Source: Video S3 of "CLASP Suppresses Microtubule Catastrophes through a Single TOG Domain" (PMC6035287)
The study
The authors grow microtubules from purified proteins on glass and use TIRF microscopy to test how CLASP proteins and their separate domains affect microtubule dynamics. No cells are filmed here.

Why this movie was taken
It belongs to the tests of compressive force. Microtubules grow from GMPCPP-stabilised seeds fixed to the glass, inside 15 µm wide channels enclosed by SiO2 barriers 1.7 µm high, and can meet a barrier. The authors sort contacts into sliding, stalling and buckling. Present are 20 nM mCherry-EB3 (magenta; EB3 is a plus-end-binding protein), 30 nM GFP-CLASP2α (green) and unlabelled tubulin (15 µM, 30°C), so soluble tubulin adds no colour of its own. The methods describe seeds made with some rhodamine-tubulin, which may also show in magenta. Two clips run one after the other, each with a printed label; the min:s clock appears to restart for the second. Images were taken every 2 s. Scale bars 3 µm.

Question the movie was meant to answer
With EB3 and CLASP2α present, what does a growing microtubule do, in shape, end position and growth, when it meets a barrier?

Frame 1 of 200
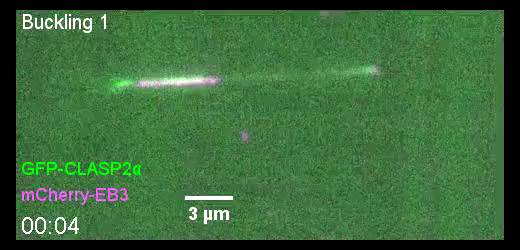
A single microtubule is growing freely by adding tubulin at its ends, and nothing shows that it has met a barrier yet. It was nucleated from a GMPCPP seed, a stable, glass-bound stretch about 5 µm long that carries strong CLASP2α signal together with magenta signal from EB3, seed rhodamine or both. From one end of the seed runs a straight extension of roughly 10 µm, tipped by a small EB3 spot. EB3 is known to prefer the GTP-like lattice just behind a growing end, so this is most likely the plus end with its stabilising cap intact. CLASP2α is faint along the extension and strengthens toward that tip, consistent with recruitment through EB3. The short CLASP2α-rich, EB3-poor segment beyond the other end of the seed is probably the slower minus end.

Polymerisation can itself push. When a tip is blocked while its seed is held, the microtubule is compressed: it may slide along the wall, stall, or keep growing and bend. In other work, load slows tubulin addition and favours catastrophe, the switch to shortening. CLASPs are known to suppress catastrophe and promote rescue, so the test is whether an end carrying EB3 and CLASP2α survives that load. The unlabelled barrier probably lies ahead of the plus end.

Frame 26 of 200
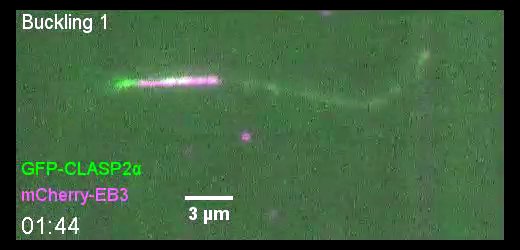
The microtubule has met the barrier and is buckling: it keeps adding tubulin while its end is blocked and its seed stays fixed. Until about 0:52 the plus end advanced freely, gaining roughly 3 µm (about 4 µm/min), and a compact spot of EB3 and CLASP2α travelled with it. The end then stopped moving forward, which places the wall there. By 1:12 the shaft had bowed sideways, and the bow has since deepened to 2–3 µm.

The end has gained almost no forward distance since contact, but the contour has lengthened by a little over 1 µm in about 50 s, so polymerisation continues, probably slowed by load. The end has also shifted slightly along the wall as the shaft bends.

The tip signal weakens after contact but CLASP2α remains detectable. A shorter EB3-binding cap under slower growth would explain the dimming, as would the tip lifting out of the TIRF layer. No catastrophe is visible yet, consistent with CLASP2α protecting the loaded end, though without a CLASP-free control this clip cannot show it.

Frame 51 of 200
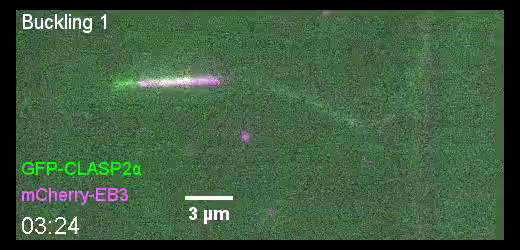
The microtubule is still compressed between its fixed seed and the wall and keeps lengthening, first fast while its end slips and then slowly once the end is held. Between 1:44 and about 2:12 the plus end, carrying clear EB3 and CLASP2α, slides roughly 0.8 µm along the barrier, and the contour gains about 1.7 µm by 2:20 (nearly 3 µm/min, not far below free growth). The slip probably relieves some of the load, so tubulin can add more easily.

From about 2:20 the end stays put, and the contour gains only about 0.7 µm by 3:24 (0.6–0.7 µm/min). The shaft steepens against the wall and the bow deepens to nearly 3 µm off the seed axis, from about 1.6 µm at 1:44. This is what a blocked tip should do when it pushes harder against a stiff, short bow.

The tip spot dims strongly, but a weak EB3 and CLASP2α spot keeps returning at the same place on the wall, where there was none before the tip arrived. A shorter cap under slower growth would explain the dimming, with bleaching or tilt out of the TIRF layer as alternatives. No lasting catastrophe occurs; brief shortening with rescue is too small to exclude.

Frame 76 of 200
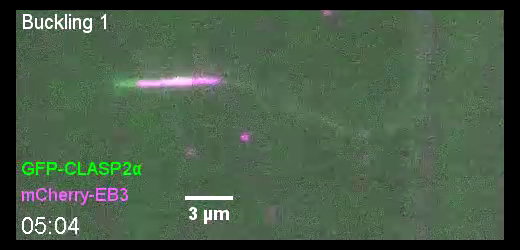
The microtubule is still growing against the wall four minutes after contact, but at its slowest. Its contour lengthens by only about 0.8 µm in 100 s (roughly 0.5 µm/min, against about 4 µm/min before contact), and the bow deepens from just under 3 µm to about 3.4 µm off the seed axis. The seed does not slide back, so compression is still borne by bending of the shaft. Near-stalled growth is what load on the tip should produce, since it makes each tubulin addition harder.

The distal shaft curves out of the bow and runs nearly parallel to the barrier, ending about 2.2 µm beyond the level of the seed. A weak EB3 and CLASP2α spot marks that end and stays in place, so the end is held there and is no longer sliding. New polymer added at it must push the arm back along the wall and into the bow.

The weak spot fits a small surviving cap. A pause or a brief shortening with rescue could hide within so little growth, but lasting depolymerisation does not fit the persistent bend.

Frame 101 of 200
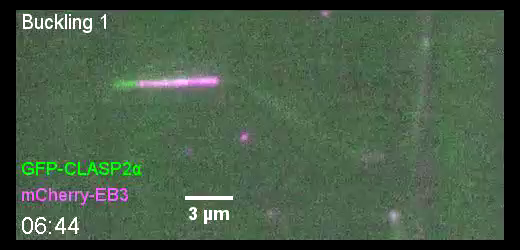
The microtubule stays buckled and now grows faster under load. Its bow deepens from about 3.4 µm to nearly 5 µm off the seed axis, and its contour lengthens by about 2.4 µm in 100 s (roughly 1.5 µm/min), about three times the rate of the preceding 100 s. A longer, more bent shaft pushes back with less force, so the buckle has probably lowered the load on its own tip.

The end does not move: a spot of EB3 and CLASP2α about 2.2 µm beyond the seed level stays at the same place on the wall and brightens from about 5:36. It was not there before the tip arrived, so it is most likely the held plus end, and its brightening fits a longer cap at the faster growth. A deposit left on the wall by the tip is less likely but possible. The extra length is fed back along the wall into the bow, while the seed stays fixed.

Separately, a bright EB3- and CLASP2α-positive spot enters beside the wall by 6:28 and advances roughly 1 µm in 16 s. That matches the earlier unloaded growth, so it is probably another microtubule's free plus end.

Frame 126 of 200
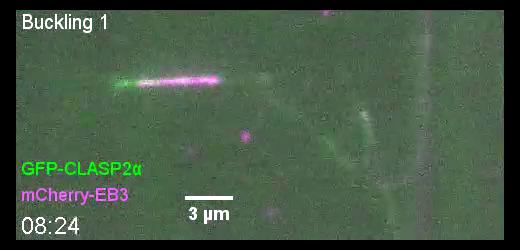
The buckled microtubule is lengthening briskly under load more than seven minutes after contact. Its contour gains about 3.5 µm in 100 s (roughly 2 µm/min, half the free rate), and its bow deepens from about 5 µm to 6.6 µm off the seed axis. The plus end stays held at the same place on the wall, still marked by EB3 and CLASP2α, so the added polymer goes into the bow. The speed-up continues as the bow enlarges, which fits a falling buckling force.

The newcomer is confirmed as a second microtubule with a free plus end. Its EB3- and CLASP2α-bearing tip, trailing CLASP2α-decorated lattice, advances about 6.3 µm in 100 s (nearly 4 µm/min). It slows to about 2 µm/min before reaching the bow, crosses it at about 7:36 and then runs faster. It did not visibly push the bow back, since the bow deepened against its direction of growth. Its comet is about twice as bright as the spot at the loaded end, consistent with a longer cap on the faster tip.

A further tip, with EB3 and CLASP2α, leaves the seed straight along its axis from about 7:44 and is nearly 3 µm out by 8:24. The seed therefore supports more than one filament, only one of which is buckled.

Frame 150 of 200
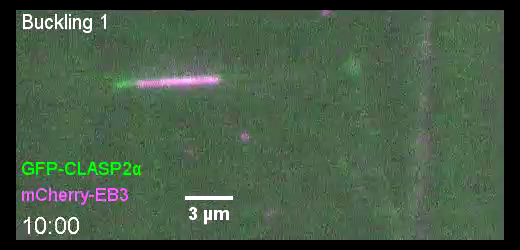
The buckled microtubule keeps growing under load to the end of the clip, about nine minutes after contact. Its bow reaches about 8 µm off the seed axis and its contour about 25 µm, a gain of a little over 2 µm by 9:44 (roughly 1.7 µm/min). At 10:00 the proximal shaft is hard to see, but the bottom of the bow and the arm along the wall are still in place, with the spot of EB3 and CLASP2α still at the held end. The shaft has therefore not depolymerised; its faint proximal part probably lies higher in the TIRF layer.

The straight filament from the seed is about 4 µm long at 8:40, when its EB3- and CLASP2α-bearing tip is brightest, and about 5 µm by 9:16. It coexists with the bent shaft, so the seed is probably a bundle or has a second filament growing along it.

The free microtubule gains only about 3 µm in 96 s. Its tip slows and its comet fades after 8:40, nearly vanishing around 9:20. By 9:24–9:28 a comet reappears roughly half a micron behind the earlier tip and then runs at nearly 4 µm/min. It may have shortened briefly and been rescued, or a lagging part of an incomplete tip may have resumed growth. A faint comet therefore need not mean load.

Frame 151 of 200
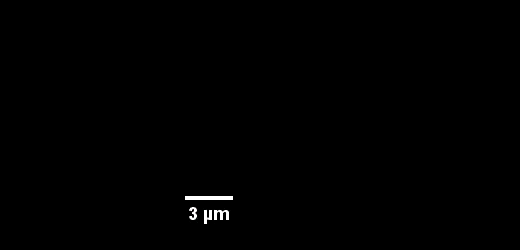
No microtubule is imaged here: the blank frame, with only its scale bar, separates the two clips, so the loss of all EB3 and CLASP2α signal is an editing break and not disassembly.

The first clip therefore ends at 10:00 with the seed in place and the buckled microtubule still bent against the wall. What it supports is that a microtubule with EB3 and CLASP2α present kept its plus end blocked for about nine minutes while its contour roughly doubled, from about 13 to 25 µm. That requires continued tubulin addition under compression, slowest between about 2:20 and 5:00 and faster as the bow enlarged. It does not exclude short pauses or shortening with rescue at the faint end.

The next clip should be an independent example, to be judged afresh, and without a CLASP-free control neither can assign this persistence to CLASP2α.

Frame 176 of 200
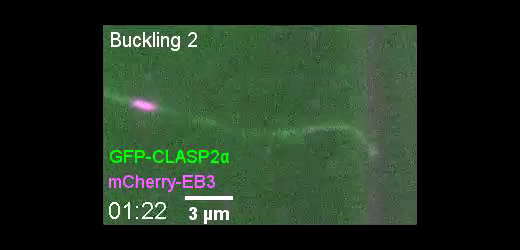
A second microtubule is now buckling against its barrier, because its blocked end keeps adding tubulin while its seed stays fixed. At 0:14 its extension, nearly 14 µm long, is straight and already at or very near the wall. It is still almost straight at 0:30, but by 0:50 it has bent into a shallow S. By 1:22 the part near the wall arches about 1.3 µm off the line from seed to end, and the proximal part dips about 0.5 µm the other way.

The seed and the contact point barely move, so the bend requires new polymer: roughly 0.7 µm in about 50 s, well below the nearly 4 µm/min of the free ends in the first clip. The end behaves as a pivot, with no clear sliding. The S shape suggests that the shaft is lightly restrained partway along, perhaps by the glass.

A weak spot of CLASP2α with some EB3 remains at the contact at 1:06–1:22, consistent with a small surviving cap. No catastrophe is visible. CLASP2α dims along the shaft, possibly through bleaching or lifting from the TIRF layer.

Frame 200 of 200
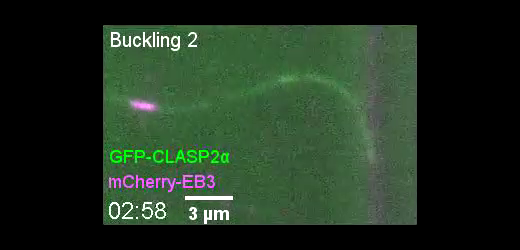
The second microtubule keeps polymerising against the barrier, and its buckle snaps from a shallow S into one arch that then grows. The snap is abrupt: between 1:22 and 1:26 the middle of the shaft jumps about 1 µm sideways, while seed and contact stay put. Stored bending energy released in this way, probably because a weak restraint partway along let go, explains the jump without a burst of growth. The arch then rises steadily, to about 3 µm off the seed-to-end line by 1:54 and nearly 4 µm by 2:58.

That steady rise does need new polymer: the contour gains a little over 2 µm in 96 s (about 1.4 µm/min). This is faster than the roughly 0.8 µm/min before the snap, though still well below free growth in the first clip. A single large arch pushes back less than a tight S, so the snap probably unloaded the tip.

A spot of CLASP2α and EB3 stays at the contact through 2:54, consistent with a surviving cap, and is more diffuse at 2:58. The distal shaft has pivoted nearly parallel to the wall, which may favour sliding, although the shift is only about 0.3 µm.

No lasting catastrophe appears before the clip ends, but without a CLASP-free control this persistence cannot be credited to CLASP2α.

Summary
Each microtubule grows by adding tubulin at a plus end carrying EB3 and CLASP2α, while its stable seed stays fixed to the glass. When a barrier blocks that end, continued growth compresses the shaft until it bends. In the first clip, the end advanced freely at about 4 µm/min, met the wall at about 0:52, and the shaft had bowed by 1:12. The end slid about 1.1 µm along the wall between 1:40 and 2:12, then stayed at one place, marked by a weak EB3 and CLASP2α spot, until 10:00. The contour roughly doubled, from about 13 to 25 µm: growth fell to about 0.5 µm/min between 2:20 and 5:04, then rose to 1.5–2 µm/min as the bow deepened from about 3.4 to 8 µm. In the second clip, a nearly straight microtubule at the wall became a shallow S by 0:50, snapped to a single arch between 1:22 and 1:26, and reached almost 4 µm by 2:58. Its growth rose from about 0.8 to 1.4 µm/min after the snap. In both, a larger, softer bend probably lowers the load on the tip and lets it grow faster.

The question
With EB3 and CLASP2α present, a microtubule meeting a barrier bends while its end stays near the contact, and it keeps lengthening more slowly than a free end. The movie answers this clearly for shape (frames 26, 126, 176 and 200), and for growth from the lengthening contour. End position is also answered: the first end slipped once and then held, and the second moved only about 0.3 µm, although the first end is faint and could in principle be a deposit left on the wall. Neither shows lasting catastrophe, though brief shortening with rescue is possible in the first. Two clips labelled as buckling cannot give outcome frequencies. There is no CLASP-free control here; in a companion movie whose labels list EB3 and tubulin but no CLASP2α, one microtubule met a barrier about six times in nine minutes, each time losing its EB3 signal within about half a minute and retreating. That contrast fits protection by CLASP2α but is one microtubule under conditions I could not confirm.

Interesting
1. CLASP2α forms brighter patches on the bent shafts, including near the arch apex at 2:58 (frame 200) and on the bow at 8:24 (frame 126). It could bind strained or damaged lattice; in other work it stabilises damaged lattice and limits softening of microtubules bent by flow (PMC7280784). Confidence is low, because the still-straight second microtubule has similar patches at its start, and height in the TIRF layer also changes brightness. Bend microtubules by flow with uniformly labelled tubulin as a height reference.

2. The free microtubule leaves a stationary patch of CLASP2α, with weaker EB3, on its lattice where its tip passed at about 8:08; the patch lasts about a minute as the tip grows on. It may mark an incomplete stretch of lattice held by CLASP2α. The patch is clear, its cause uncertain; a particle caught on the shaft is possible. Labelled tubulin would show whether the lattice there is thinner and later fills in.

3. The free microtubule's comet fades after 8:40 and nearly vanishes around 9:20, then returns roughly half a micron behind the earlier tip before growth resumes. CLASP2α might rescue a briefly shortening end, or hold an incomplete tip until it is completed. Confidence is moderate to low; faster imaging with and without CLASP2α would test it.

